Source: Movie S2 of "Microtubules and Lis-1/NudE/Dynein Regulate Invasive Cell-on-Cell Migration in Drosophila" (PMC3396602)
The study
The authors film border cells, a group of about 8 cells from the anterior follicular epithelium of the egg chamber that move between the giant germ-line nurse cells towards the oocyte. They ask what microtubules and microtubule regulators do in this movement, using drugs, mutants and RNAi in cultured, dissected egg chambers.

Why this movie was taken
It is the control for the drug-treatment movies, showing an early phase of migration. Genotype slboGal4, UAS-10×GFP/+; the legend of the related figure says drug controls received DMSO vehicle alone. Top panel: GFP (green, all confocal sections projected; slbo-Gal4 drives it in border cells) over one central section of the membrane dye FM4-64 (red). Bottom panel: the same GFP projection in white. Anterior is left; the oocyte is off the image to the right. Sections were 3 µm apart. Printed clock in minutes, 0.0 to 63.0 over 46 frames (about 1.4 min per frame). No scale bar is visible in the frames supplied.

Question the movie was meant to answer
How do the position and shape of the border cell cluster, and any cellular extensions, behave over time in an untreated control?

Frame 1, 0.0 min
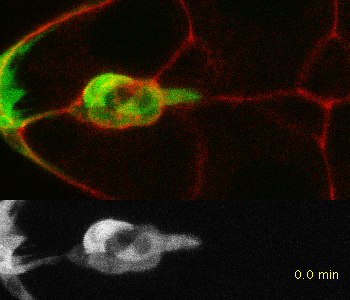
The border cells have left the anterior follicular epithelium and are at an early stage of migration, squeezing as one compact group between the nurse cells. FM4-64 outlines these giant germ-line cells, whose shared boundaries converge ahead of the cluster. slbo-Gal4 drives GFP in the border cells and also in anterior follicle cells, which still line the tip of the chamber. The GFP-poor centre of the cluster probably holds the two polar cells, which other work shows are non-motile and carried along by the outer border cells.

From other studies, the border cells grip nurse cells through E-cadherin, while PVR and EGFR read ligands from the oocyte and bias Rac-driven, actin-rich protrusion toward it. This untreated-type control sets the baseline for asking what microtubules add to that behaviour.

The cluster is already polarized: one front cell extends a single tapered protrusion, about half as long as the cluster body, toward the oocyte and in line with the nurse-cell boundary ahead. Behind, a thin GFP-positive strand runs along another nurse-cell boundary to the epithelium, so detachment may not be complete; the strand could be a rear cell's tail or a process from an epithelial cell. One frame cannot show whether the protrusion is growing, holding or retracting.

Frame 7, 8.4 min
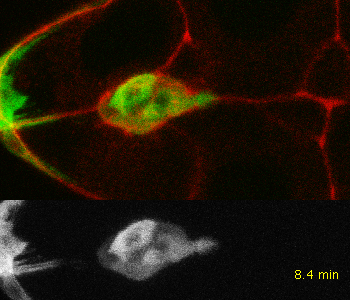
The border cells are advancing as a unit: the front leads, then the rear lets go. The protrusion tip moves toward the oocyte mainly in the first 4 minutes, then nearly stalls. The rear barely moves until about 3 minutes, then catches up, so the cluster shifts by roughly a quarter of its body length while the nurse-cell junctions stay almost still.

The front cell's protrusion shortens and its base widens as the cell body pushes into it, leaving a short, knobbed extension. Its tip slips back only slightly, near 7 minutes, and recovers, so this looks mostly like a held extension being filled from behind. E-cadherin grip on nurse cells and myosin-driven contraction probably contribute, but neither is labelled.

The rear cell loses its tapered tail and rounds up. A faint GFP thread still spans the widening gap at 5.6 to 7.0 minutes, so the link stretches before it gives way; by 8.4 minutes only traces remain and detachment looks nearly complete. The brighter strand on the epithelial side persists and GFP-positive spikes remain beside it, favouring an epithelial process without excluding a torn tail. The nurse cells close together behind the cluster.

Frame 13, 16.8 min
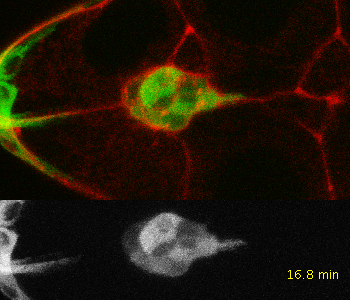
The border cells repeat their advance: the front cell extends, then fills its protrusion while the rear follows. In the first 3 minutes the knobbed process becomes a longer, thin one and its tip moves fastest. The process then thickens from its base and tapers as the cell body enters it, ending as a broad front with a narrow spike. The rear follows in small steps, and the cluster gains about a quarter of its body length while nurse-cell junctions barely shift. Probably Rac-driven actin renews the protrusion and adhesion holds it, with contraction moving the cell bodies.

The GFP-bright cell keeps its place on one flank, so the cells advance without visible tumbling, and no other cell sends out a comparable protrusion.

Detachment now looks complete. The strand, still rooted in the epithelium, refills and reaches almost to the cluster's rear at 9.8 minutes; from 11.2 minutes a clear gap opens and the strand stops following. A remnant of a torn tail would not be expected to lengthen and brighten after the link has faded, so this further favours an epithelial process. The anterior follicle cells lose their jagged inner edge late, perhaps as they relax after the cluster's departure.

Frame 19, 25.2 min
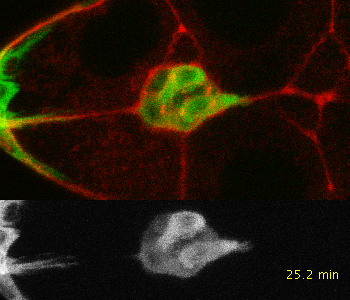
The border cells spend this interval mostly bringing the rear up to a front that holds its ground. The rear advances in two steps, near 19–21 minutes and again at the end, while the protrusion tip stays almost level until about 21 minutes and then creeps forward, so the cluster shortens. The front spike shrinks to a cone, re-extends thinly, then thickens as the front cell fills it.

Nurse-cell junctions ahead move anteriorly, more than the epithelium does, and the boundary between them and the protrusion straightens. The anchored protrusion may be pulling on nurse cells through E-cadherin, though drift of the egg chamber could contribute.

The GFP-bright cell no longer keeps its place: its nucleus moves toward the front flank and its body trails behind, so cells are probably shifting position or the cluster is turning slightly. From about 22 minutes one corner of the rear is drawn out into a short GFP-positive point, with a faint thread trailing from it at 25.2 minutes. A rear cell is probably still gripping what lies behind as the cluster pulls away. The epithelial strand persists without following the cluster, as expected of an epithelial process.

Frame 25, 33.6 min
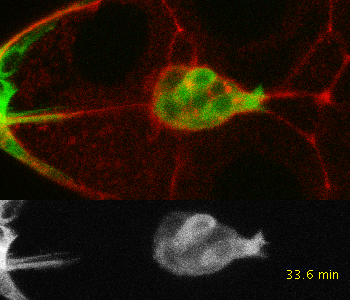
The border cells stretch between an advancing front and a rear that still grips, then release the rear quickly. Until about 31 minutes the protrusion tip gains ground while the rear cell draws out into a tapered tail along the nurse-cell boundary, lengthening the cluster by roughly a quarter. Between 30.8 and 32.2 minutes that tail collapses, and the rear rounds up and moves forward; the cluster returns to its starting length, displaced toward the oocyte.

The tip slips back slightly during the release, as expected if front and rear were pulling on each other. In other border-cell work, myosin-driven contraction at the rear depends on the kinase Misshapen (PMC6718686); contraction and adhesion turnover probably free this tail, but neither is labelled.

The front process becomes knobbed, then flares into several short spikes where nurse-cell boundaries diverge. The nearest junction ahead holds its place until 32 minutes and then begins to shift back toward the tip, without meeting it yet. That is consistent with local pulling but too small to establish it. The leading cell may be probing alternative paths here.

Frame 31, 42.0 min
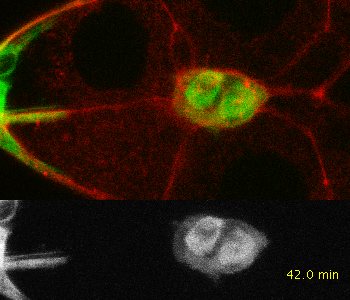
The border cells appear to hand the lead from one cell to another while the rear catches up. The first leader's flared process becomes blunt and broad by about 36 minutes, then its front draws back and rounds up. As it does so, a neighbour with dimmer GFP extends a thin process along the straighter nurse-cell boundary, reaching furthest at 39.2 minutes before shortening to a cone. This is the first comparable protrusion from another cell. Probably the cells compete for guidance input, with Rac activity falling in one and rising in the other.

The rear advances mostly by 39 minutes, but the tip gains almost nothing overall, leaving the cluster shorter and rounder. The GFP-bright cell compacts and ends nearer the rear as others move past it, supporting rearrangement within the cluster. Small side and rear points appear at the end.

The nearest nurse-cell junction closes onto the cluster's front by about 35–36 minutes, moving back further than its neighbours, so the cluster now sits directly where two boundaries part. It does not spring back toward the oocyte as the first leader withdraws. If it was pulled, the neighbour or the nurse cells' own rearrangement now holds it. Junctions farther ahead and behind only drift slightly anteriorly together.

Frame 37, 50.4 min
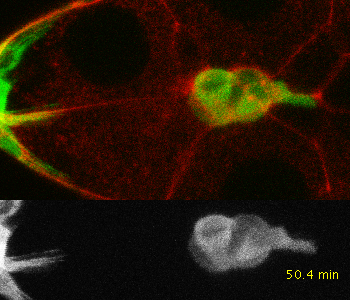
The border cells rebuild their leading protrusion, and this time it outruns the cluster body. The short front cone becomes a thin process by 44.8 minutes, most likely from the neighbour that took the lead earlier, though overlapping GFP leaves its owner uncertain. From 46.2 to 49.0 minutes it thickens and flares into a fork where nurse-cell boundaries diverge. The prong toward the straighter boundary then lengthens into a finger reaching the three-way nurse-cell junction, while the other shrinks to a shoulder. Probably the cell tests two paths and Rac-driven actin growth wins on one, through guidance input or easier space between nurse cells.

The small rear and side points vanish by about 46 minutes, so protrusion becomes confined to the front. The rear moves in two small steps, by about 45 minutes as its point is drawn in and again after 48 minutes, gaining about a third as much ground as the tip. The GFP-bright cell rounds up at the rear flank. The junction ahead barely moves: so far the finger grows to it rather than pulling it in.

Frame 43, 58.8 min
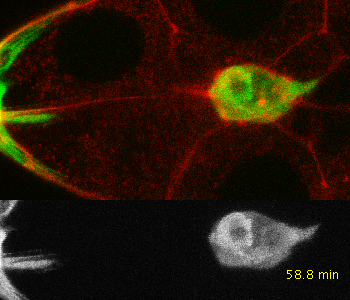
The border cells shorten their long finger, bring the body and rear forward, then send out a new process. The finger holds its reach at the three-way nurse-cell junction until about 53 minutes, then shortens to a wisp by 56.0 minutes as the cell body also pushes into its base. The junction comes back with the fingertip, by roughly a sixth of the cluster's length and more than twice as far as neighbouring junctions drift. The fingertip therefore seems to keep its grip and haul nurse-cell membrane toward the cluster while the body moves up to it; nurse cells pushing the finger back could look similar. This is the clearest sign so far of local pulling. E-cadherin adhesion and myosin are plausible agents, neither labelled.

A tapered process then grows back to about the same reach, into the oblique boundary beyond the displaced junction, so the finger's earlier success did not fix the route. Guidance signalling through Rac probably renewed it; overlapping GFP hides whether the same cell made both. The tip gains little overall, while the rear advances mainly after 54.6 minutes and the cluster shortens by over a tenth.

The GFP-bright cell is now rearmost, replacing a dimmer cell. It forms a short point against FM4-64-rich membrane, where nurse cells are probably closing behind it.

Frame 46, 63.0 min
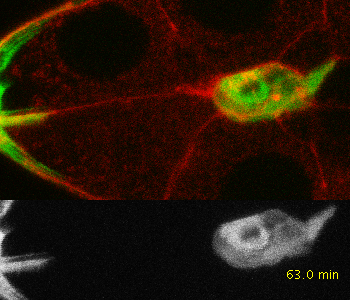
The border cells follow the new route for the rest of the movie: the leading process lengthens and thickens along the boundary it entered at 58.8 minutes, reaching the next nurse-cell junction by 63.0 minutes. By 60.2 minutes, its base fills with GFP-bright cytoplasm. A narrow spike then bends into the boundary and becomes a stout, tapered process. Extension and filling now overlap, unlike the finger that shortened. Sustained Rac-driven actin growth and E-cadherin grip probably stabilize it. The point where the two boundaries part moves toward the oocyte again as the front fills, so the cluster is now opening the nurse cells apart there. The next junction shifts slightly back as contact is made; that single late shift resembles the pulling seen with the finger but cannot establish it.

The rear takes one small step by 60.2 minutes and then holds, so the cluster lengthens by about a tenth. The GFP-bright cell loses its rear point and its nucleus moves forward only about as far as the cluster does. A dimmer cell shows behind it again, so cells are still shifting or the cluster is turning.

Over the hour, this control cluster advances by repeated extension, withdrawal or filling, and rear catch-up, with prominent protrusions mostly confined to its front. Microtubules are unlabelled, so their contribution requires the drug comparison.

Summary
The border cells migrate as one cohesive group between nurse cells: a front cell extends a protrusion, cell bodies move into it or it withdraws, and the rear lets go and catches up. The rear's last visible link to the epithelium thinned to a thread by 7 minutes and was gone by about 11. A tail stretched and collapsed at 30.8–32.2 minutes, showing the rear's grip and release. The lead appeared to pass to a neighbour around 36–39 minutes. A long finger reached a three-way nurse-cell junction at 50.4 minutes and shortened by 56.0, and the junction came back with it, as if pulled. A new process along another boundary replaced it, stout by 63.0. The GFP-bright cell changed place, so cells rearranged or the cluster turned; both are known in border cells (PMC5382290). Overall, the cluster moved about one and a half body lengths (protrusion excluded) toward the oocyte while nurse cells drifted slightly anteriorly. From other work, PVR/EGFR guidance, Rac-driven actin and myosin (PMC6718686), with E-cadherin adhesion, probably drive this cycle; none is labelled here.

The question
The movie answers this clearly for one control cluster. The cluster advances persistently but unevenly (0.0, 16.8, 33.6, 50.4 and 63.0 minutes), alternating between elongated and rounder shapes. It nearly always carries one main front extension, which is tapered (0.0), thin (16.8), flared (33.6), finger-like (50.4) or redirected (63.0). Individual extensions last minutes; rear tails and side points are brief. Projected, overlapping GFP hides who owns some protrusions, and 3 µm sections may miss fine ones. Without a visible scale bar, speed in micrometres is unavailable. One control cannot show what microtubules contribute; that needs the drug comparison.

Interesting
1. A GFP-positive strand stays rooted in the anterior epithelium along the nurse-cell boundary. It reaches nearly to the departing rear at 9.8 minutes and then stops following. By about 40 minutes it has become a bundle roughly twice as wide and three times as bright, although the cluster's own GFP hardly changes; its free end draws back late. A torn tail should fade, so I favour follicle-cell processes, with moderate to good confidence. In another control movie of this study a tether from the rear cell thins and snaps instead. Photoconverting single epithelial or border cells before detachment would show the strand's origin.

2. The leading protrusion forks, reaches a junction, draws that junction back as it shortens, then enters another boundary (46–63 minutes). The cells may both sample paths and use an adherent tip to haul themselves along. The junction's displacement beyond its neighbours is clear; pulling is a moderate inference, path sampling a weaker one. Laser-cutting the finger while it shortens, and asking whether the junction springs back, would test pulling; a Rac sensor in 3D with full nurse-cell outlines would test sampling.

3. FM4-64 forms a bright wedge immediately behind the cluster, most clearly from about 57 minutes and more weakly at 37.8 and 50.4. Nurse-cell membranes may fold or be pulled together as they close behind it. A similar wedge trails the nocodazole-treated cluster, so it is not peculiar to this control. Confidence in the cause is low, because one section and dye uptake could mislead; a germ-line membrane marker with fine z-sections, plus laser cutting, would test folding and tension.

